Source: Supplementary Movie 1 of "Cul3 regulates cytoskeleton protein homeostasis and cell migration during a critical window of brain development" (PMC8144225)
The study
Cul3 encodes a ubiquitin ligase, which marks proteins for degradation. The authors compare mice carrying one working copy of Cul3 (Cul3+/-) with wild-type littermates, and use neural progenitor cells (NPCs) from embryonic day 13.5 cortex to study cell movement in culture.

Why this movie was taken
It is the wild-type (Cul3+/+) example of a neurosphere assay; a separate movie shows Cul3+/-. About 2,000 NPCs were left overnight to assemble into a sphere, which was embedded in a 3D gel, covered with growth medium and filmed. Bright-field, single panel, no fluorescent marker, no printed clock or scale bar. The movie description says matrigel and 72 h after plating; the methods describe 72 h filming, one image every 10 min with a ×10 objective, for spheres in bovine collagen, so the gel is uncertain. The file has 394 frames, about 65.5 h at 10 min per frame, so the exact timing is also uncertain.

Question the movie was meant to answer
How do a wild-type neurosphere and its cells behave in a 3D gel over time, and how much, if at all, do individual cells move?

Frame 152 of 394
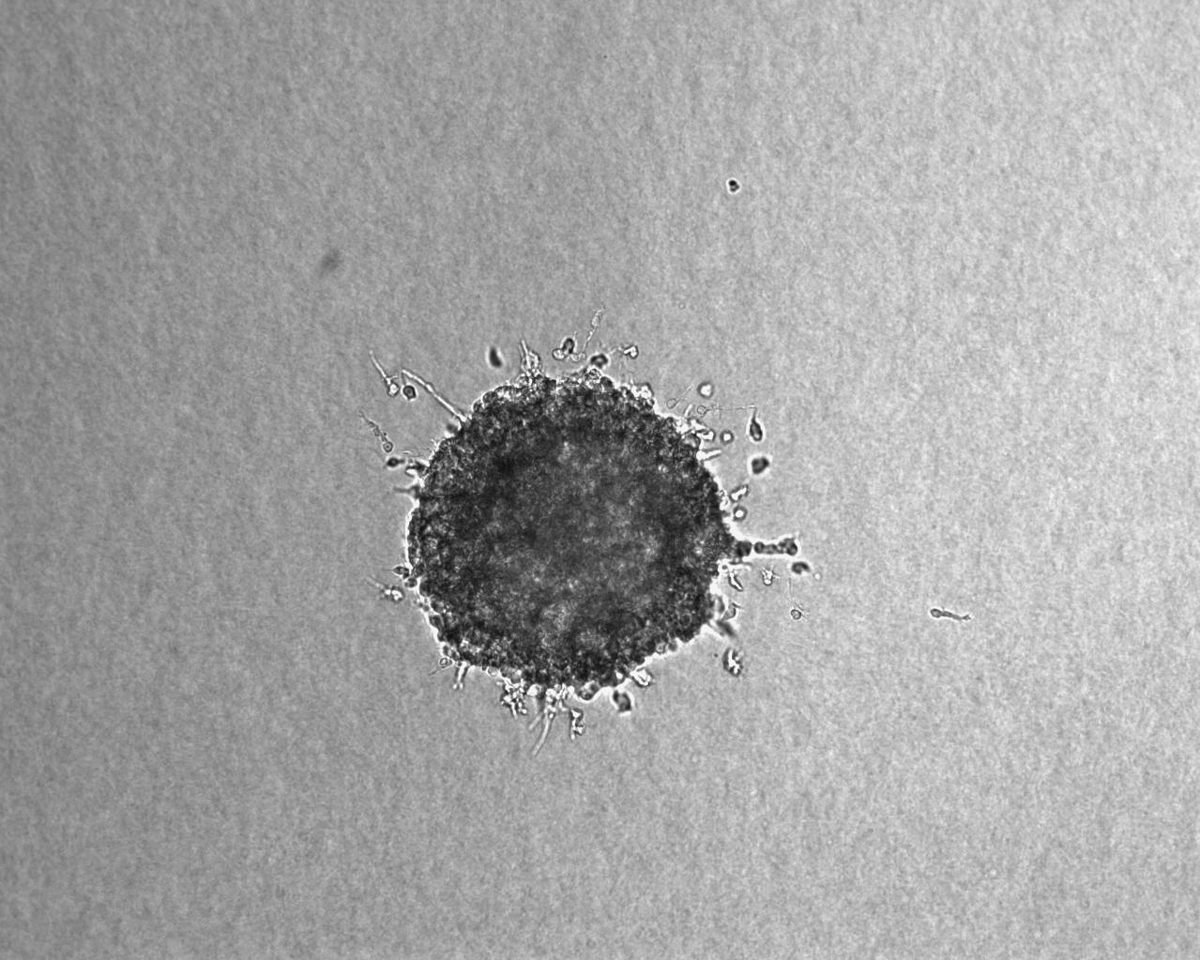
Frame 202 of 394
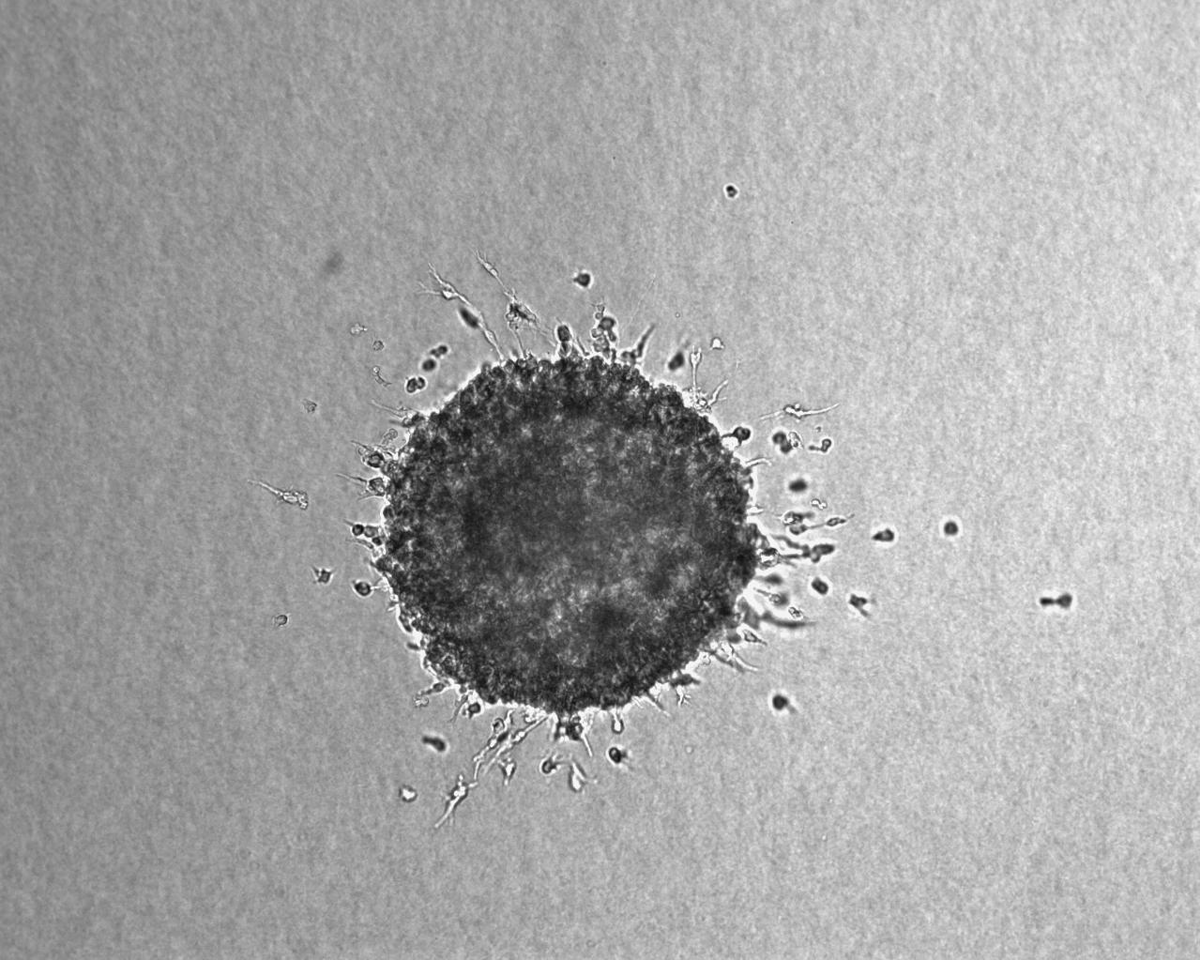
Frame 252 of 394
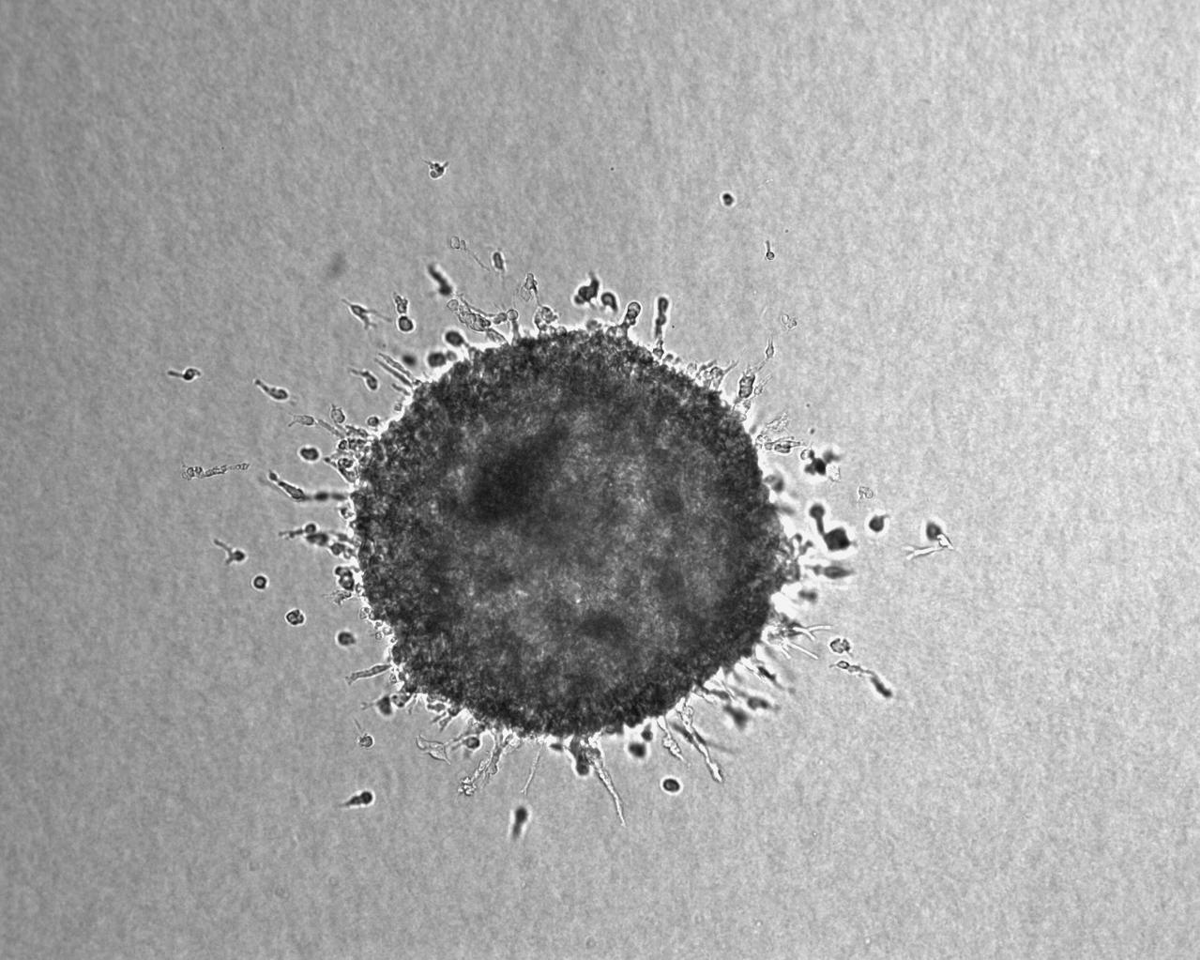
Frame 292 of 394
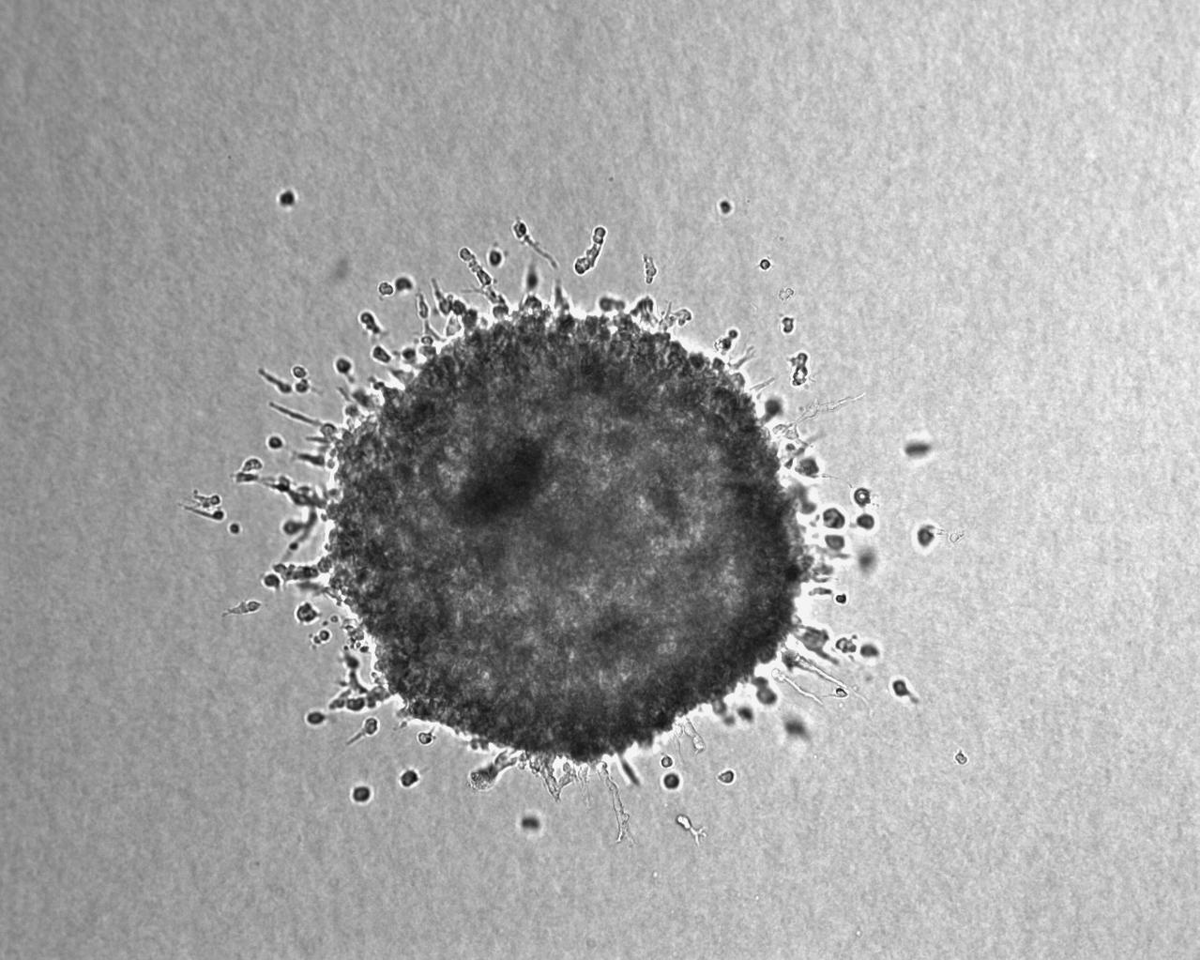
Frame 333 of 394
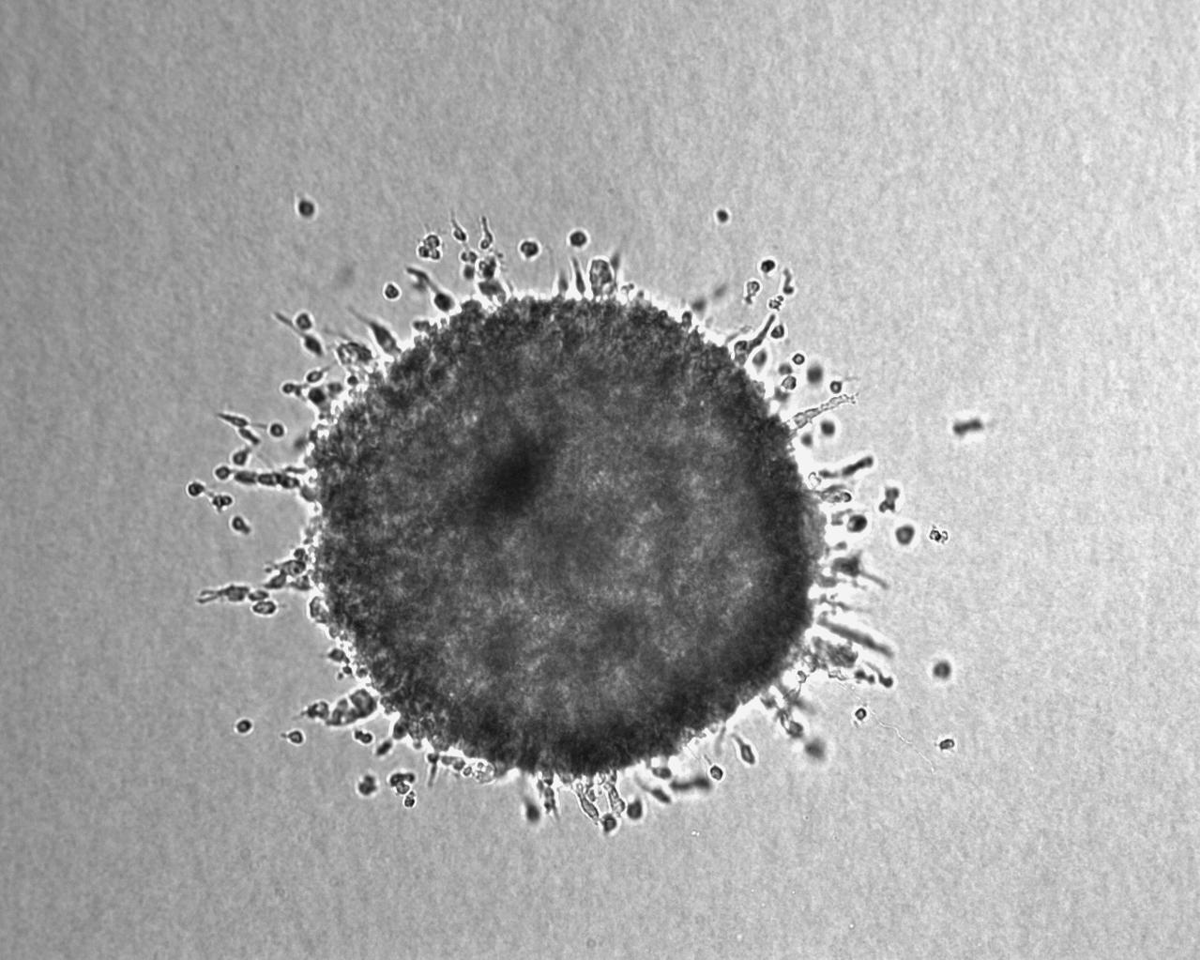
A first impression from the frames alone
The leader's return points at another isolated migrant rather than at the sphere's centre. Positions read from the contact sheets at frames 202, 214, 225 and 236 lie on a fairly straight oblique line that leads to the rounded neighbour, and the leader stops beside it. The bearing to the sphere's centre was much closer to horizontal, differing from the path by roughly 20 degrees. Long rest in contact follows. This offers an alternative to the sphere attraction or random turning proposed in the notes: attraction to a nearby cell, perhaps by a diffusible cue, a thin process, or gel fibres strained between the two cells. It is one event, so coincidence remains quite possible.

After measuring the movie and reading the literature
Returning brain progenitor stops beside another lone cell
In one event, a progenitor cell that had crawled far from its sphere turned back along a bent path, came to rest beside another lone cell for roughly 15 hours and then left, and the movies cannot show whether it was drawn to that cell or met it by chance.

A progenitor that had crawled far from a wild-type sphere rests, then turns back at about frame 200. This is one event. The first reader's geometry holds: over frames 202-236 it heads within 4 deg of a rounded migrant lying between it and the sphere, and 23 deg away from the sphere's centre.

Full-rate tracking changes the picture. The first leg points 30 deg away from that migrant and nearer the centre. At 206-210 the front forks and the cell follows the upper branch. It then swings through 140, 133 and 154 deg and nearly stalls for 20 frames, some 60-70 px short. The line seen in four stills averages a bent, halting path, although every leg after the first is within 15 deg of the neighbour.

The meeting is less certain than it looked. At 244-249 the cell grows a two-pronged front: one prong meets the neighbour's outline, the other runs past it toward the sphere. The neighbour stays a dark, haloed disc while the arriving cell is thin and bright-lined, though it looked dark and haloed when far out. I infer different depths, so touching is seen only in projection. They stay adjacent until about frame 338, roughly 15 h at 10 min per frame; then the cell extends a process outward and leaves.

Was it attracted? That cannot be settled here. A cell that ends beside another must, on average, have headed for it, so alignment alone is circular. A straight return within 30 deg of the sphere's bearing passes within 20-30 px of some migrant for 7-31% of headings. Target-blind walks reach this particular neighbour in under 6% of runs, but the case was chosen because it did. Other cells' inward headings show no significant mean bias toward the nearest migrant. Narrow-angle counts do lean that way in wild type, for example 4 of 19 against 3 of 19 mirror headings, or 13 of 42 against 3; the lean appears in 7 of 8 overlapping settings, reaches p<0.05 in one, and there weakens without the leader and vanishes when the sampling start shifts. The single mutant movie shows none (2 of 9 against 2).

Two markers move slowly sphereward, suggesting the surroundings are pulled inward, but far too little to carry the cell.

The paper plots origin-fixed tracks, speed and persistence, which cannot show neighbour relations. Published work warns that encounters occur by chance and shows remote mechanical attraction in other cells.

Verdict: a real return and a real projected meeting. Chance or sphereward movement, with touch-range steering at the end, is likelier than long-range attraction, which remains untested. Many reversals imaged in depth would decide.

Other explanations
The rivals overlap, so likelihoods need not sum to 1.
(1) Short-range, process-mediated steering at the end (about 50% as a component). For: one prong meets the neighbour's outline at 245-249 and the soma follows that side. Against: the other prong passes it; different focal look; later separation.
(2) Long-range attraction to the migrant by diffusible cue or strained gel (about 15%). For: headings 0-15 deg off from 206; lean of narrow-angle counts in wild type; low target-blind arrival. Against: first leg, stall 60-70 px away, no significant mean bias, no lean in the mutant movie, no clear response by the neighbour. Mechanism untested.
(3) Homing to the sphere, neighbour in the way (about 25% as a contributor). For: first leg 11 deg off centre; one prong continues sphereward. Against: later legs 20-41 deg off centre.
(4) Carriage by gel contraction or stage drift: excluded as main cause.
(5) Guidance along matrix fibres: cannot be tested in bright-field.

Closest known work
Nearest: PMC8298713 (opened by passages): immune cells among tumour cells; an observed encounter does not show chemotactic approach because blind cells meet targets by chance; gives a per-step test. Same question, different cells. PMC6478854 (opened): macrophages move toward contracting fibroblasts through collagen deformation over hundreds of micrometres; the proposed mechanism, shown in other cells. PMC3367915 (opened): neural stem cells adhere irreversibly after about 5 s of filopodial or membrane contact; suspended cells, whereas here the leader leaves. PMC4333314 (opened): neuroblasts in chains repeatedly make and break contacts; untreated neurosphere cells move randomly and independently. PMC4773852 (opened): tumour spheroids orient collagen radially far away. Left as new: only a single described return, projected meeting and departure of a cortical progenitor in gel.

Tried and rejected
A check returned no output; first threshold segmentation picked up background texture and was replaced. My first verdict, 'not supported', was changed to 'cannot tell' after repeating the strict test over eight settings, with and without the leader and with a positive control: its power is low (7-46 inward steps in wild type, 3-32 in mutant). The low values of a check were not used as p values because the event was selected by its outcome. The neighbour's small process at 240-242 points down-left, so was not taken as a response. No physical distances: no scale bar.

